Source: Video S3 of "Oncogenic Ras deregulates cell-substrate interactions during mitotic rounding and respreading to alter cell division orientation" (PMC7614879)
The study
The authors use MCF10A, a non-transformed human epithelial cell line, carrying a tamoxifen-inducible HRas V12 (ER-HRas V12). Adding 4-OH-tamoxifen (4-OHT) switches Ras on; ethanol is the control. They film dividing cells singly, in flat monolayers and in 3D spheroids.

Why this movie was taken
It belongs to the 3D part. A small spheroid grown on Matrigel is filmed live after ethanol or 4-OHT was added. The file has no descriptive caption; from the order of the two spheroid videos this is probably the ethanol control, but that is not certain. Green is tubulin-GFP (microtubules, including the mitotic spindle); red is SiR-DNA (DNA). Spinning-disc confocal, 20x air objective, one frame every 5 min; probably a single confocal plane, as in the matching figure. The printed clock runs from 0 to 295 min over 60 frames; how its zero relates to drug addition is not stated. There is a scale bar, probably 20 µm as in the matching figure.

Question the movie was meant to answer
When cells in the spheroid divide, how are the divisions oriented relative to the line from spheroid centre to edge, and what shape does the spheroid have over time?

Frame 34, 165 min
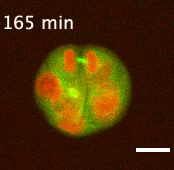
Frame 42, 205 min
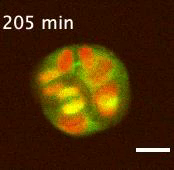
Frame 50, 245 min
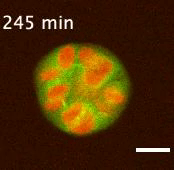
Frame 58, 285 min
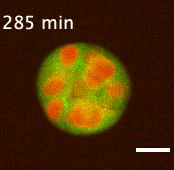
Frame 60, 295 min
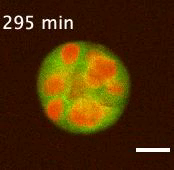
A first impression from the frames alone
The midbody drifts from mid-nuclear level to the inward face over about two hours, while the outer notch closes. Seen: at 150-165 min the tubulin bridge lies about halfway along the two radially elongated daughter nuclei. By 185-200 min it lies nearer their inner ends, and at 245-275 min its spot lies at or just inside those ends. Over the same period the outer surface notch closes and a thin tubulin-poor line remains between the daughters. So the inward position develops over time and was not fixed when the furrow closed. Established: in lumen-forming epithelia the midbody can mark the future apical site, but MCF10A polarise apically only weakly. Inference: the daughters may zip together from the outer side and push the midbody inward, or the midbody may be actively moved inward. Outward movement of the nuclei could look the same.

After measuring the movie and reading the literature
Midbody returns inward while its daughter nuclei move outward
In one division in a small ball of human breast epithelial cells, the thread joining the two sister cells shifted outward as they pinched apart and then drifted back to the old spindle level over about an hour, while the sisters' nuclei moved outward past it.

What is missing first: there is one plane, no membrane or polarity marker and no perturbation, so the cause is untested; and the inward drift was seen in 1 of 2 trackable bridges.

In lumen-forming epithelial balls the bridge between sister cells often ends on the inner, apical side. The first reader saw a bridge in an MCF10A spheroid pass from mid-nuclear level to the inner ends of the nuclei. Fig 6I shows this same spheroid as the Ras-off control.

The movement is real. From 155 to 245 min the continuously tracked bridge moves 7 px, about 4 µm, inward in the image; its distance from the spheroid centre falls from 29.9 to 23.0 px, with scatter about 0.5 px. Along the left nucleus it goes from 41% to 98% by 255 min. The right nucleus agrees (29% to 82%) until 205 min, when a neighbour begins to overlap it. The notch fills. Most movement is over by about 215 min: one hour, not two.

Three measurements go against a simple inward drive. The nuclei move too, outward by 4-6 px by 185-195 min. The spindle had been at y 62-64 and the bridge was displaced to y 58-59 as the furrow closed, so its later y of 64-66 is largely a return. And the central cell's bridge, though it also shifts outward at furrowing (radius 18.8 to 23.4 px), then stays at 22.5-24.2 px.

I first thought the furrow cut deeper from the inside. A direct check gave only weak support: the mother cell's centre was about y 61-62, with the spindle 2-3 px inside it and the early bridge 2-3 px outside, and clefts appear on both sides. An off-centre spindle pinched near the cell middle explains part of the outward shift.

The best remaining account, about 45%, is that daughters spreading over the notch carry the bridge back while nuclei settle outward. Zipping fits but is untested. Neighbours rounding at 165-175 min, or tilt and rotation suggested by changing nuclear sections, remain possible.

The Ras spheroid has no resolvable bridge, and the flat-cell movies lack tubulin, so repetition elsewhere is not testable. The paper's stills stop before the return and I found no account of midbody depth. Post-furrow apical midbody migration is known in worms and inner midbody placement in MDCK cysts. What is left as new is one division's outward-then-back path.

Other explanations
1. Nuclei and surface move, bridge fixed: refuted as sole cause from 155 min (bridge moves 7 px in image, about 6 px to centroid), but relative to anaphase it explains most of the net offset from the left nucleus. 5% as sole cause.
2. Neighbour crowding: left and central cells enter mitosis at 165-175 min, during the return. Timing fits; but the bridge is already moving inward at 160-170 min, and a cell rounding beneath it should push outward. 20%, may contribute.
3. Tilt, rotation or focus change: single plane; the left nuclear section grows from about 200 to 250 px and the right nucleus is overlapped, so some z change is real. Against as full cause: smooth track and stable outline. Cannot be tested. 15%.
4. Directed apical repositioning, as in lumen-forming epithelia: direction fits; against: stops near the former spindle radius, bridge 2 does not do it, no marker. 10%.
5. Another tubulin structure followed: rejected to about 265 min, possible after 280 min. 5%.

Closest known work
Nearest: PMC6983721 (passages read). C. elegans gut and pharynx midbodies form after symmetric furrowing and migrate afterwards to the apical midline. Same: movement after furrow closure towards the tissue interior. Differs: embryo, markers present, repeated in many cells, true net migration.
PMC5117205 (passages read). MDCK/Caco-2 cysts: states asymmetric furrow ingression puts the midbody at the apical side by the end of abscission; PRL-3 moves post-mitotic midbodies laterally. Same: 3D cyst, inner midbody. Differs: lumen-forming cells with midbody markers; no outward-then-back excursion in the passages read.
PMC4822036 (passages read). First cytokinetic bridge sets the MDCK apical site via Rab35. Differs: two-cell stage, central bridge.
PMC4976216: search abstract only.
Left as new: only the outward-then-back path, with nuclei moving the other way, in one MCF10A control division.

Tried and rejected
Whole-spheroid drift: rejected; outline and centroid change 1-2 px, bridge 6-7 px. Saturation: midzone clipped near 255 at 130-150 min, affecting width more than centre. Furrow strongly deeper from inside: tested, only weakly supported, withdrawn as the main explanation. Right-nucleus values after about 210 min discarded (mask merges). Spindle measure after 155 min discarded (another spindle enters the window). First midzone estimate (y 60.4 at 145 min) came from a small window; wider windows give 63.2-63.5. Daughter nuclei of bridge 2 not quantified: overlapping nuclei from the left cell's division make identities ambiguous. The daughters' inner cell faces after cleavage were not measurable without a membrane label.

